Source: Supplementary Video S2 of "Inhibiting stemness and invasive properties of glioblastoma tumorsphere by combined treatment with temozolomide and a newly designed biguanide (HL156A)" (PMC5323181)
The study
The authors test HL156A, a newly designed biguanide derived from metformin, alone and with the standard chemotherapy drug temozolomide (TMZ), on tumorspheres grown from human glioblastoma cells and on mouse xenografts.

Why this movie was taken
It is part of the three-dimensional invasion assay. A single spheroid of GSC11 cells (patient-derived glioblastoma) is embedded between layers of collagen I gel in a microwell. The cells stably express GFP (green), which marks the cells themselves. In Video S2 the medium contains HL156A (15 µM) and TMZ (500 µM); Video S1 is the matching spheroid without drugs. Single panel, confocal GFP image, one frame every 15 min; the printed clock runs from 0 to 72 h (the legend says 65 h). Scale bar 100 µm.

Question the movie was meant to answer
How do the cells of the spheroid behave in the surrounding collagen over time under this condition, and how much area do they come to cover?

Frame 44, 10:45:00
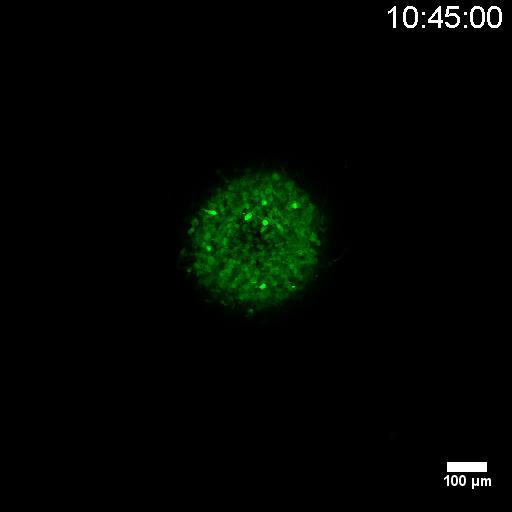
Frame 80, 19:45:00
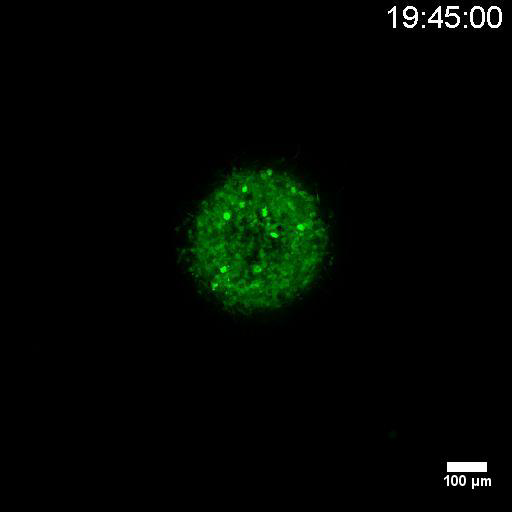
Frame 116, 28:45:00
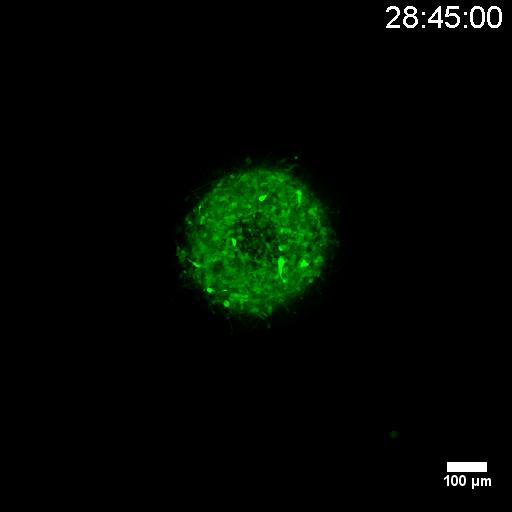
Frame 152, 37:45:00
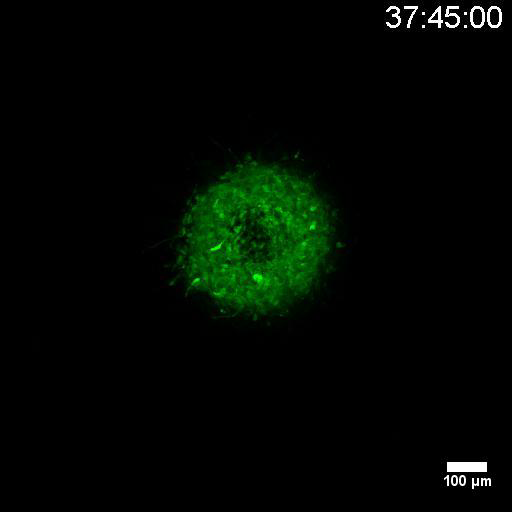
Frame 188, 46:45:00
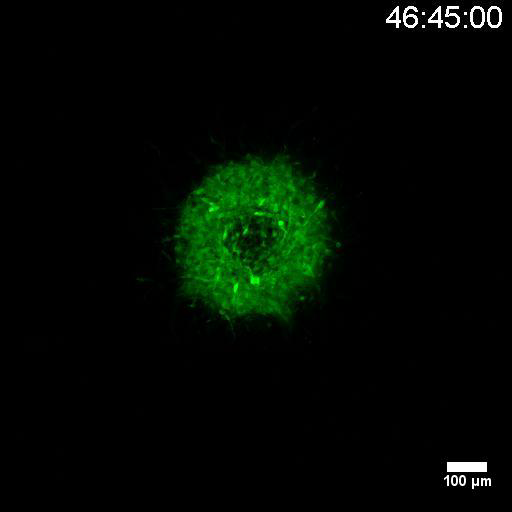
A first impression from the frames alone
A GFP-poor core opens progressively while the outer cell layer stays motile. Seen: patchy central gaps from about 6 h become a bounded core about 100 µm wide at 46:45, 150 µm at 53:45 and 170-180 µm at the end. The core persists through global dimming and brightening. The background predicts no hollowing, and the notes say the other spheroid shows only small gaps. Established: spheroid centres can die, and light scattering lowers deep signal. Inference: drug-linked central death, emigration of core cells, or thinning of the centre as the mass flattens are all possible. If it is drug-linked, an outward-spreading area measurement would conceal central loss.

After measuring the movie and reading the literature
Dark centre opens in a spreading tumour sphere
In the one drug-treated brain-tumour sphere filmed, the centre loses about four-fifths of its green signal relative to the surrounding ring; outward cell movement can explain its late widening but not its earlier opening, a weaker gap also forms in the one untreated sphere, and whether the drugs, cell death or imaging depth cause it is untested.

Two things first. No death stain, z-stack or replicate accompanies these movies, so the cause cannot be tested directly. And the test of the simplest explanation, cells walking out of the core, failed for most of the opening.

The observation stands in 1 of 1 treated spheroid. Captioned stills in the supplement show that the main movie is Video S2, HL156A plus temozolomide, and the other is the untreated S1. Relative to the surrounding annulus, central GFP falls from 1.09 early to 0.49 at 46:45, 0.29 at 53:15 and 0.22 at 72 h. The hole is 82-107, then 140-157, then 166-182 µm wide, as the reader estimated. A stable edge exists only from about 35 h. The outer ring remains mobile.

What opens it? From 40 to 53 h the inner edge retreats 2.38 µm/h, while tissue there moves outward at only 0.44 (CI -0.10 to 0.93, n = 53 frame pairs); a known shift added to the same frames was recovered, so the method could have seen the movement. From 53 to 72 h flow and edge agree at 0.73 µm/h (n = 75). Outward spreading thus fits the late widening only. The earlier opening needs loss of cells or GFP in place, movement out of plane, or a changed plane. The steepest step coincides with a brightness swing, but the deficit does not reverse, and sharp small bodies remain visible in the core.

Untreated S1 develops a weaker, later gap (81-98 µm). At equal expansion it is still filled: 0.99 against 0.46 at 1.6-fold area. That favours a treatment difference, but with one spheroid each, different starting size, a saturated start and unknown focal depth. Against a drug effect, the paper finds little GSC11 death (Fig. 3A, E), and by eye 0 of 5 combination panels in Fig. 5A have a distinct single central gap, while 3 of 5 controls do.

The paper prints the dark centre in its S2 still but, in the passages read, never discusses it; area is taken from migrating edges. An edge-based area would ignore central loss, as the reader said. Hollow cores in collagen are known: irradiation-study melanoma spheroids lose most core cells, leaving a rim, ascribed to emigration (PMC10119213), and temozolomide causes core-biased apoptosis in other glioma spheroids (PMC2747547). What is left as new is a time course in one spheroid whose hole widens faster than its tissue moves. Size-matched, multi-depth, nuclear-labelled replicates with a death dye would decide.

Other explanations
For the early opening (before 53 h), probabilities as main cause:
(1) Imaging plane/depth, incl. thinning or movement out of plane, 40%. For: focus/gain swings at the two fastest changes; confocal cannot image whole spheroids beyond 100-150 µm; plane depth unstated. Against: small sharp bodies are resolved in the core and contrast rises; deficit survives re-brightening; untreated sphere of equal radius (200 µm) is filled, 1.09 versus 0.51, though at an unknown depth.
(2) Central death from ordinary oxygen/nutrient limits, 20%. For: sparse persistent bodies in both cores (1 h texture correlation 0.6-0.75); loss without outflow. Against: starts by 6-10 h in a roughly 300 µm sphere; body size 5.7-6.9 µm is not clearly different from ring 6.6-7.0; no dye.
(3) Drug-linked central loss, 15%. For: at matched expansion 1 treated sphere is hollow and 1 untreated is not; TMZ gives core-biased apoptosis in U87/GaMG spheroids. Against: GSC11 viability and sub-G1 essentially unchanged (Fig. 3A, E); in Fig. 5A, by eye, a distinct single central gap is in 0 of 5 HL156A+TMZ panels (TS13-20 and U87 patchy) but 3 of 5 control panels (GSC11, TS15-88, TS13-20); lower oxygen use (Fig. 3D) should ease hypoxia (inference).
(4) In-plane outward movement, 20%: see best explanation; fits 53-72 h only. The remaining 5% is unassigned.

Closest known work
PMC10119213 (opened) is nearest: MV3 melanoma spheroids in rat-tail collagen I, irradiated (0 or 4 Gy); initial volume near-completely depleted, residual core inside a rim, 'hollow zones' ascribed to emigration. Same: hollow centre with compact rim in collagen. Differs: melanoma, day 7, cleared and nuclear-labelled, no biguanide/TMZ. Left as new: only the time course in one GSC11 spheroid under HL156A+TMZ and the mismatch between edge retreat and tissue flow. PMC2747547 (opened): TMZ apoptosis highest in the core of U87/GaMG spheroids, motility unaltered; TUNEL sections, no hole opening. PMC4506363 (opened): drug effect on core of collagen-embedded glioma spheroids; no hole in passages read. PMC7827959 (opened): phenformin/gossypol/TMZ tumorspheres, area only. PMC7796078 (opened): confocal depth limit. PMC10089329 (opened): density profiles, no hollowing in passages read. PMC3510407: search abstract only.

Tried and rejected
My earlier reading that outward emptying is the main cause: withdrawn as main cause after a check. Display scaling alone: rejected. Duplicated frames: none. Scattering set by radius alone: disfavoured by the filled untreated sphere, but focal-plane difference not excluded. Dead fragments by size: inconclusive. Early outward flow at 2-15 h: 1.09 µm/h, CI -0.93 to 2.88, uninformative. First flow run gave no output and was rewritten with a synthetic control. GFP conservation not attempted because focus/gain vary. Spread measures conflict: filled main-body area grows more in S2 (293%) than S1 (165%), while the hull including detached cells gives about 280% versus 500%, the order of Fig. 5B.

